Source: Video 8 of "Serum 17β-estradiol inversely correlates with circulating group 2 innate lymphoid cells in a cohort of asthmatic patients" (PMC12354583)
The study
The authors compare control (CTL) HL60 cells with plcg2kd cells (kd is read here as knockdown of PLCG2, phospholipase C gamma 2). They stimulate the cells with the chemoattractant fMLP and follow signalling, actin and migration with fluorescent reporters.

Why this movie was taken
It follows the PIP3 biosensor PH-GFP (green), which reports PIP3 by where it sits in the cell, including at the plasma membrane. A plasma membrane marker is red. Top row: CTL; bottom row: plcg2kd. Columns, left to right: green, red, transmitted light, and all merged. fMLP is added at the beginning; the dose is most likely 10 nM, but the legend's numbering is inconsistent and its companion movie used 0.1 nM. The printed clock runs from 0.000 to 1.667 min over 41 frames, about 2.5 s apart if evenly spaced. The printed scale bar is 10 µm (the legend says 5).

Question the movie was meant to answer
Does the distribution of the PIP3 biosensor, relative to the membrane marker, change after fMLP, when and where, and how do CTL and plcg2kd cells compare?

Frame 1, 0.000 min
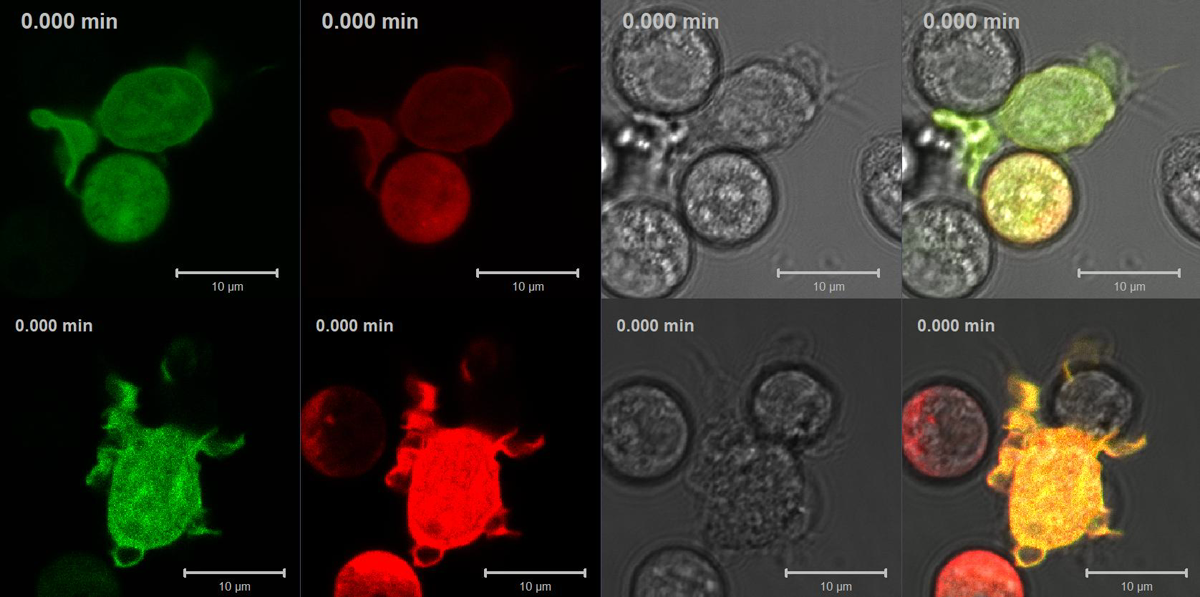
These neutrophil-like cells sense fMLP through a Gi-coupled receptor. In neutrophils, released Gβγ and Ras activate PI3K, which converts plasma-membrane PIP2 into PIP3. PH-GFP binds PIP3, so it should leave the cytosol for the membrane as PIP3 rises and return as phosphatases remove it; PIP3 helps steer Rac-driven actin protrusion. PLCγ2 draws on the same PIP2, making IP3 and DAG, so its knockdown could alter PIP3 through substrate supply or through calcium- and DAG-dependent regulators. The experiment asks whether the PIP3 response changes.

At time zero the cells are not uniformly quiet. In CTL, the round cell holds PH-GFP throughout its interior, with no clear rim, while its oval neighbour has a faint rim over a strong cytosolic pool and a bright, thin process lies beside them. The main plcg2kd cell already carries ruffles and looped protrusions, with PH-GFP both there and across its body. The membrane marker fills those same folds, so stacked membrane could explain the sensor signal without local PIP3 enrichment. The marker is close to saturated in this cell, limiting any ratio. Its ruffling may reflect spontaneous activity, or a response begun as fMLP arrived; one cell cannot establish a knockdown effect.

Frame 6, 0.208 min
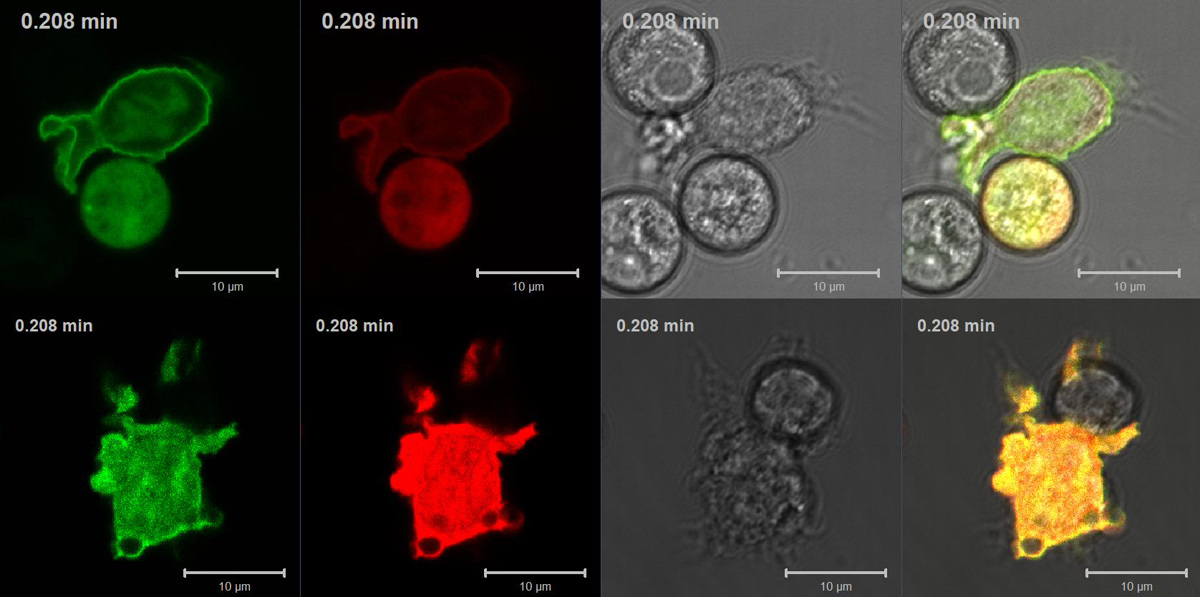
The oval CTL cell has now responded to fMLP with a rapid, near-global rise in PIP3. A jolt, probably the addition, shook these cells at 0.042 min; PH-GFP began collecting at the edge by about 0.125 min and formed a continuous rim by 0.167 min, while the cytosolic pool has lost about 30%. The process beside it became outlined too, and its outline runs into the oval cell's with no comparably bright rim between them, so it is probably part of that cell. The membrane marker's edge sharpened less, so focus or folding alone is an unlikely explanation. A rim around the whole cell fits receptors activating PI3K on all sides, before any clear polarity. The adjoining round cell kept PH-GFP in its interior; dark, vacuole-like spaces appeared in it with the jolt, probably a shift of plane.

The plcg2kd cell's jolt came later, near 0.083 min, though loose cells were already drifting past it, so its starting ruffles probably, but not certainly, preceded fMLP. Its folds have broadened and merged into lobes, suggesting actin-driven spreading. PH-GFP has begun to move outward as well: from about 0.125–0.167 min it gains on the marker along the margins, now by roughly 1.2-fold over the body, while the body has barely dimmed. PIP3 is therefore probably starting to rise, with a slower shift of sensor than in CTL.

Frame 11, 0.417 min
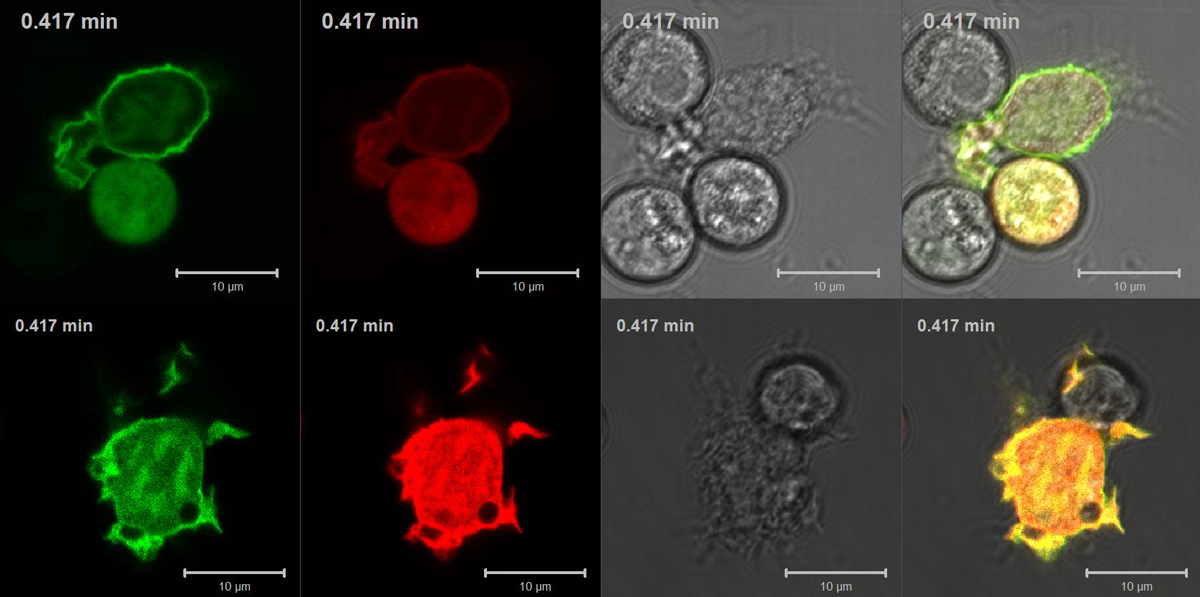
The oval CTL cell is still building its PIP3 response about 22 s after the jolt: PH-GFP rings the whole cell more brightly than at 0.208 min, and the cytosolic pool has fallen to about half its starting level. PI3K output therefore probably still exceeds phosphatase removal, with no clear front yet, although the first small bumps now roughen the rim. The adjacent process shortens and crumples from about 0.375 min, yet its edges stay PH-GFP-rich, so PIP3 there does not guarantee extension. The round neighbour remains unresponsive, and its dark spaces have faded from view.

The plcg2kd cell continues its slower sensor recruitment. PH-GFP thins in the body, by about 15% from its start, and outlines the smoother upper and side margins, where it now exceeds the body about 1.4-fold relative to the membrane marker. PIP3 can therefore probably still rise after knockdown. The shift follows its own jolt by only a few seconds but empties the body more slowly than in CTL; marker saturation and folding still limit a comparison of size. Its lower edge grows pointed folds around a sharpening dark, round space, possibly a macropinosome, another vacuole or a gap enclosed by ruffles.

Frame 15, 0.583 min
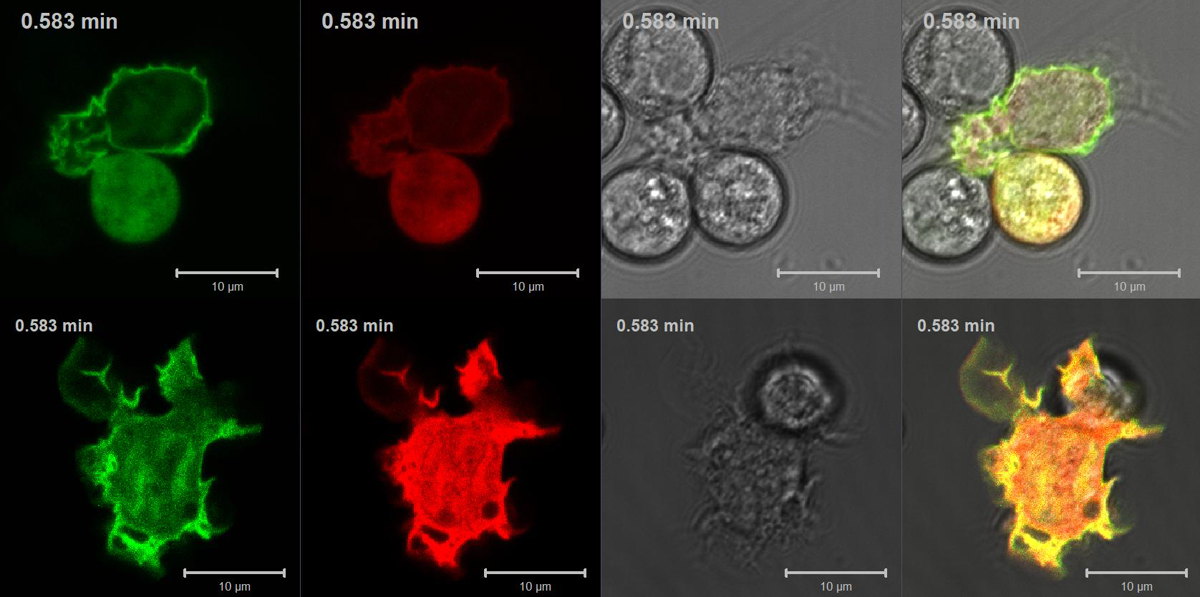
The oval CTL cell passes the peak of its uniform PIP3 signal and turns to local surface activity. PH-GFP at the body rim is strongest near 0.458 min and has since dropped by about 15%, while the cytosolic pool stays low and the non-responding neighbour keeps its brightness, so bleaching is not the main cause. A transient rise is known in neutrophils, where PI3Kγ activation is followed by PTEN reaching the membrane (PMC9630474). The smooth outline becomes angular and its small bumps sharpen into points along the upper and outer margins, probably from actin pushing the membrane. The crumpled process re-expands into a lacy, ruffled lobe with PH-GFP along its folds, so this side could be an emerging front.

The plcg2kd cell spreads more dramatically. Its upper and side protrusions, separate in this optical plane at first, broaden and join the body by about 0.542 min, and a thin, rounded membrane sheet or cup appears beyond its upper edge. PH-GFP at the margins now exceeds the body about 1.6-fold relative to the marker, which is no longer saturated over most of the cell, and the body has lost at least a quarter of its sensor. Recruitment therefore continues after knockdown, beyond what folding alone gives. The dark round space shrinks and loses contrast, through closure or movement out of the plane.

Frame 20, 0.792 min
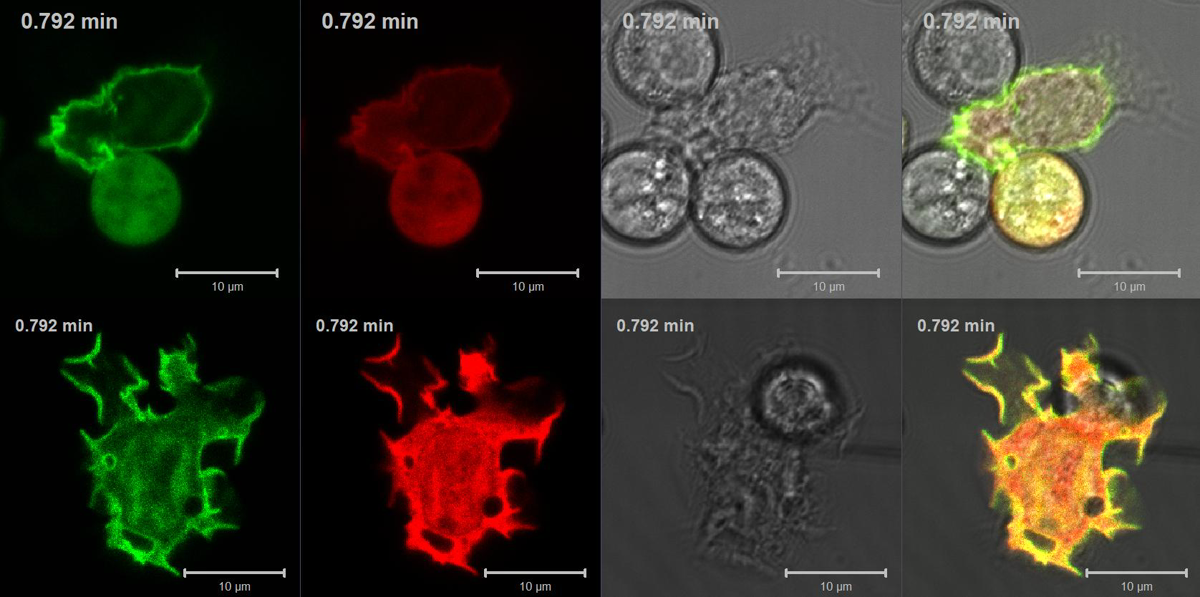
The oval CTL cell is probably polarising. The lobe becomes a compact, tapered shape whose PH-GFP folds clear from the inside and concentrate along its outer, ruffled edge, while the body rim weakens further and its remaining points become sparser. With the cytosolic pool still low, sensor is probably moving from body membrane to lobe rather than back to the cytosol. The membrane marker now looks more continuous between lobe and body, strengthening the case that both belong to one cell. PIP3 and actin growth may be reinforcing each other in the lobe, although its stacked folds also boost the sensor signal. The round neighbour remains unresponsive.

The plcg2kd cell keeps extending thin sheets in several directions, with no dominant front. Its upper cup resolves into sharp, curved ridges, probably as its margins fold or rise through the plane, and a fan widens at its upper side. PH-GFP stays enriched over the marker on these edges on every side, about 1.6-fold above the body. A small ring forms at the opposite margin by 0.750 min, possibly a macropinosome or a ruffle seen end-on. The lower dark round space is sharp again, so its earlier fading was probably not closure.

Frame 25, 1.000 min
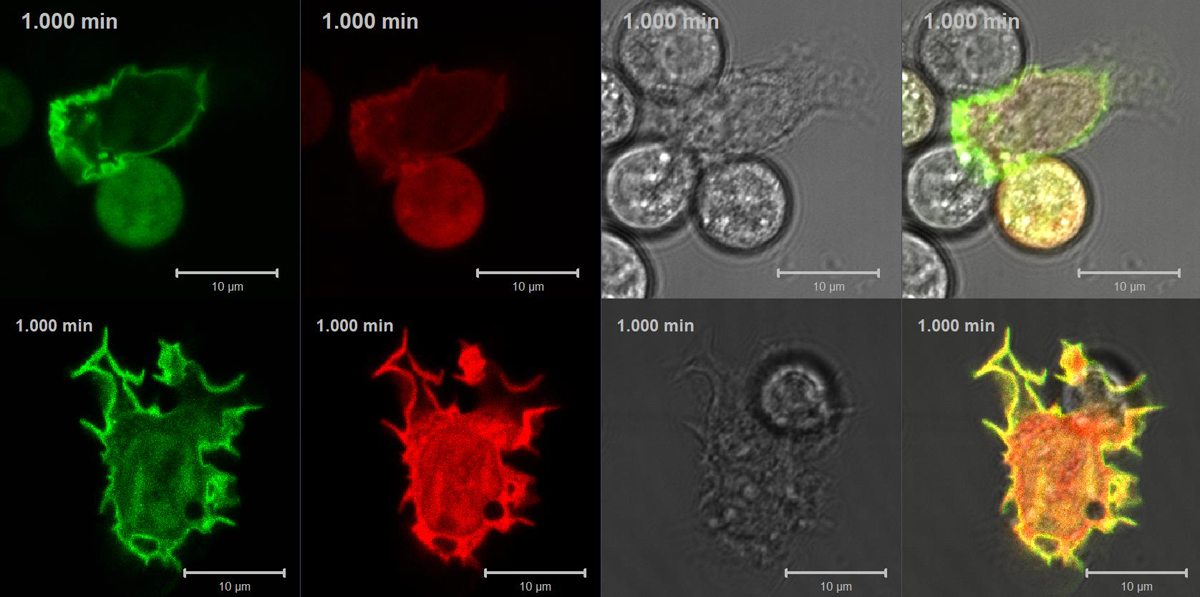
The oval CTL cell now has a clear front. Its tapered lobe spreads into a broad, blunt, ruffled edge, first along the outer margin and by 0.958 min also toward the round neighbour, and PH-GFP is brightest there. Relative to the membrane marker, the sensor at this edge is about 1.7 times that on the rim of the body, so real PIP3 enrichment is likely and ruffles alone do not explain it. The body narrows and its rim has faded to a little over half its peak, so PIP3 is biased toward the front but not lost from the rear. PI3K, Rac and actin are probably reinforcing one another there. The round neighbour still does not respond.

The plcg2kd cell remodels its protrusions without choosing a front. Its upper ridges join into a branched network, the side fan thins to curved folds, and a new loop forms along that flank. The margins now carry about twice the body's PH-GFP relative to marker, on all sides, while the body sensor has fallen by more than 40%, so PIP3 is probably raised around the whole periphery. The small marginal ring disappears by 0.958 min, by closure or leaving the plane. The dark round space stays open without a distinct PH-GFP rim, making a fresh, PIP3-rich macropinosome less likely.

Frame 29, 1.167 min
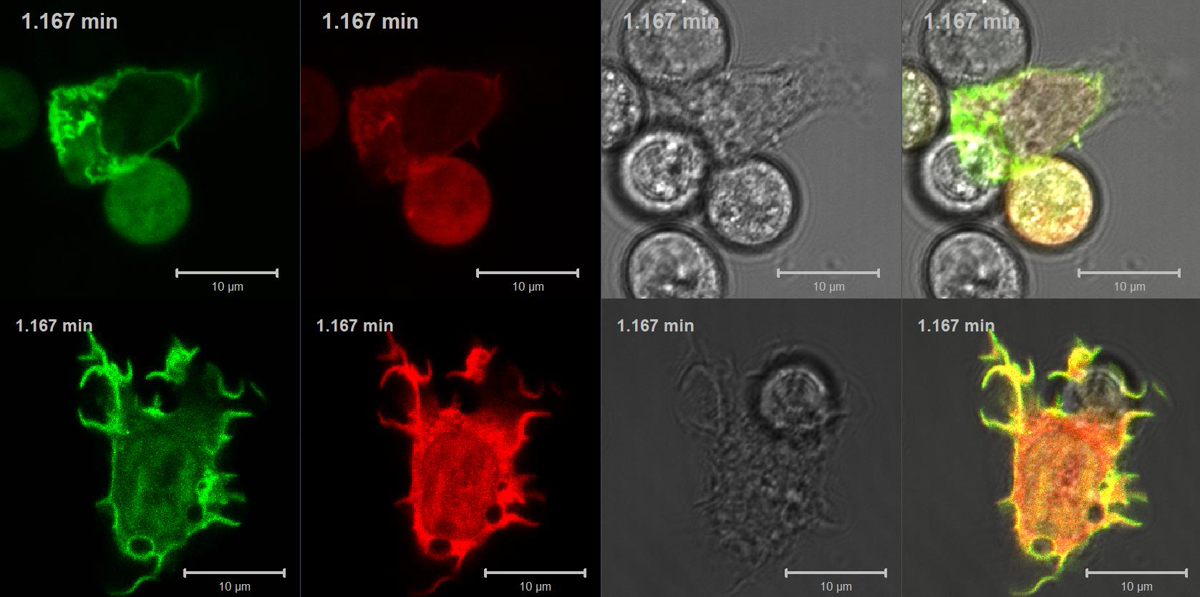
The oval CTL cell is reworking its front rather than advancing it. The outer edge does not move, while bright PH-GFP folds multiply inside the lobe and fill its formerly dark interior, raising the sensor there by about 30% as the membrane marker gains only about 5%. PIP3 is therefore probably spreading over the lobe, on actin-driven ruffles that fold back from the edge; overlapping membrane is a minor part of the gain. The body stays depleted of cytosolic sensor and keeps a weakening rim. Neighbouring cells shift as the lobe overlaps one, suggesting contact or drift. The round neighbour moves slightly but still shows no PIP3 rim.

The plcg2kd cell draws in several protrusions. Its upper branched network collapses into a thick stalk with curled ends, the upper crescent shrinks, and the side margins become simpler. Sensor enrichment at the margins levels off at about twice the body and persists on the protrusions that remain. At the lower end, an irregular loop rounds into a ring outlined by PH-GFP and marker, possibly a closing macropinosome, and a thin process enters the plane nearby by 1.125 min. The lower end tapers, but protrusions persist on several sides, so polarity remains unestablished.

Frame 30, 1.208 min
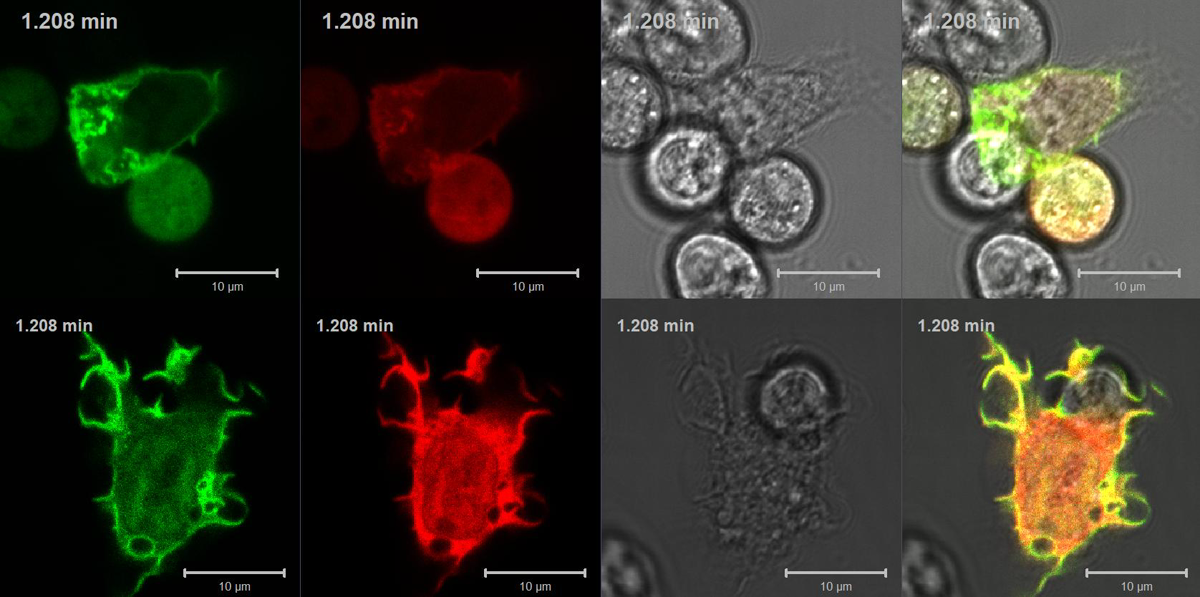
The oval CTL cell keeps its PIP3-rich front without measurable advance. Its lobe, body and most neighbours, including the unresponsive round cell, jump together by about 2 µm, so this is bulk displacement, not chemotaxis; the unlabelled cell farthest from the lobe shifts more and changes outline, probably because it is loosely attached. A second round cell, dimly PH-GFP-positive, is carried further into view beside the front and has no rim either, so this field holds two non-responders. Within the lobe, PH-GFP folds rearrange without becoming brighter, and the marker is almost unchanged. The body keeps its rim and low cytosolic sensor.

The plcg2kd cell stays in place and remodels locally. Curved folds on its lower flank open into a broader loop beside a cluster of small rings, and the dark round space next to them shrinks. Its upper side fold curves into a nearly closed loop. These are curling ruffles traced by both signals, yet PH-GFP on the margins remains about twice that of the body relative to marker, so they are probably PIP3-rich as well as folded. The lower ring persists, so its closure and uptake remain unproven, and no dominant front appears.

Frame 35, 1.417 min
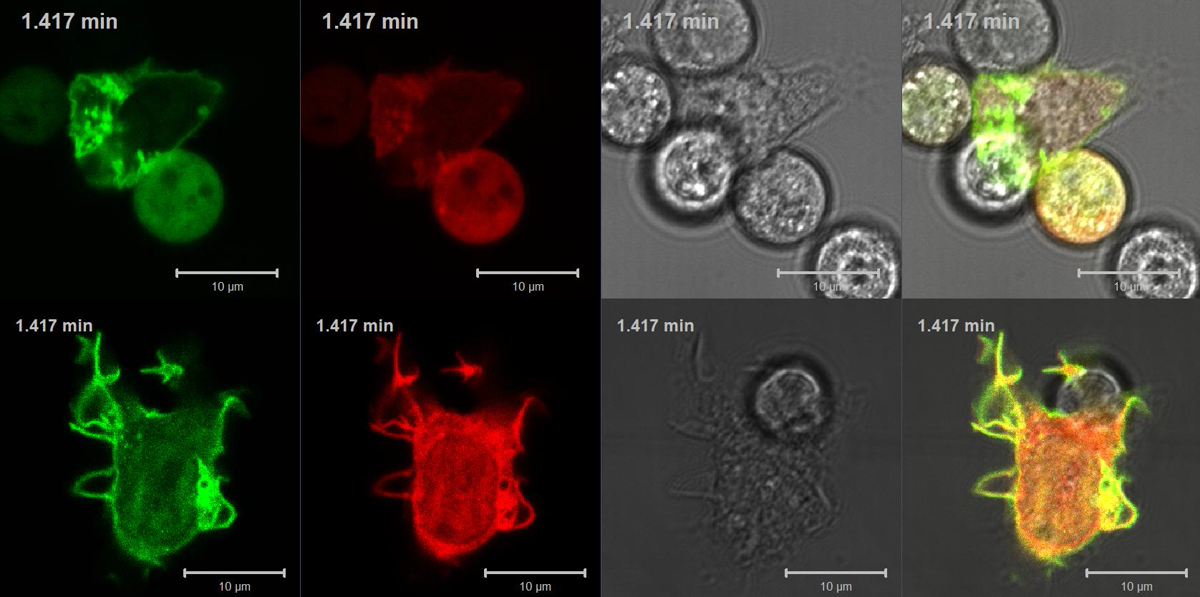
The oval CTL cell is losing PH-GFP from its front edge rather than sharpening its polarity. Sensor at the outer edge falls by about a third with the marker down only about a tenth, folds inside the lobe dim less, and the rim around the tapering rear also thins, so front and rear weaken together. Falling PIP3 is possible, but the cytosolic pool does not refill, so membrane leaving the plane may contribute. A small bright spot lies just inside the rear margin by 1.333 min, possibly a fold or vesicle. The front still does not advance. The round neighbour again shows dark, vacuole-like spaces but no PIP3 rim. The loose unlabelled cell travels over 10 µm in about 12 s around it, too fast for crawling, so it is probably carried by fluid.

The plcg2kd cell withdraws its lower process and rounds that end, while a thin loop emerges on one flank from 1.250 min. Folds on the opposite flank condense into a bright patch carrying about 2.6 times the body's PH-GFP relative to marker, so PIP3 is probably high there as well as membrane stacked. The long-lived dark round space beside it is gone by 1.250 min, and the lower ring shrinks and disappears between 1.375 and 1.417 min, each by collapse, fusion or leaving the plane. Protrusions therefore turn over without one clear front.

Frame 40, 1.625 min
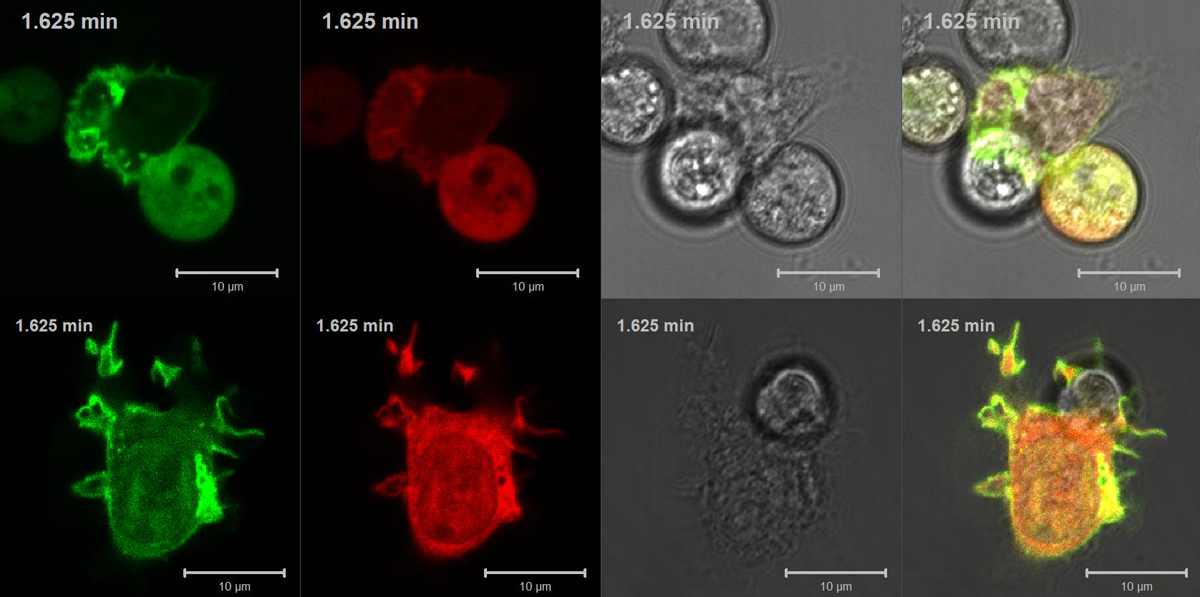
The oval CTL cell's front becomes thinner, scalloped and dimmer. PH-GFP folds that crossed the lobe recede, leaving a dark upper middle by about 1.583 min, bright folds in its lower half and a patch near the body, and the part of the lobe toward the round neighbour retracts to a ragged edge. Sensor over the lobe drops faster than the marker, so PIP3 there is probably declining, yet the cytosolic pool does not recover, as it should if all that sensor were released. The rear tip shortens by about 1.5 µm in fluorescence and loses its bright spot, but transmitted light still shows a tail there and the round neighbour's profile widens slightly. A focal shift may therefore exaggerate both the lobe's dimming and the rear loss. The round neighbour still forms no rim.

The plcg2kd cell continues to turn over protrusions. Its upper stalk separates from the body in this plane by 1.500 min, folds at that shoulder curl into a ring, and the opposite shoulder sends out a thin process from about 1.542 min. Flank loops shrink or compact into a marginal patch. These structures keep about twice the body's PH-GFP relative to marker on several sides, so PIP3 probably stays raised around the periphery without a single front.

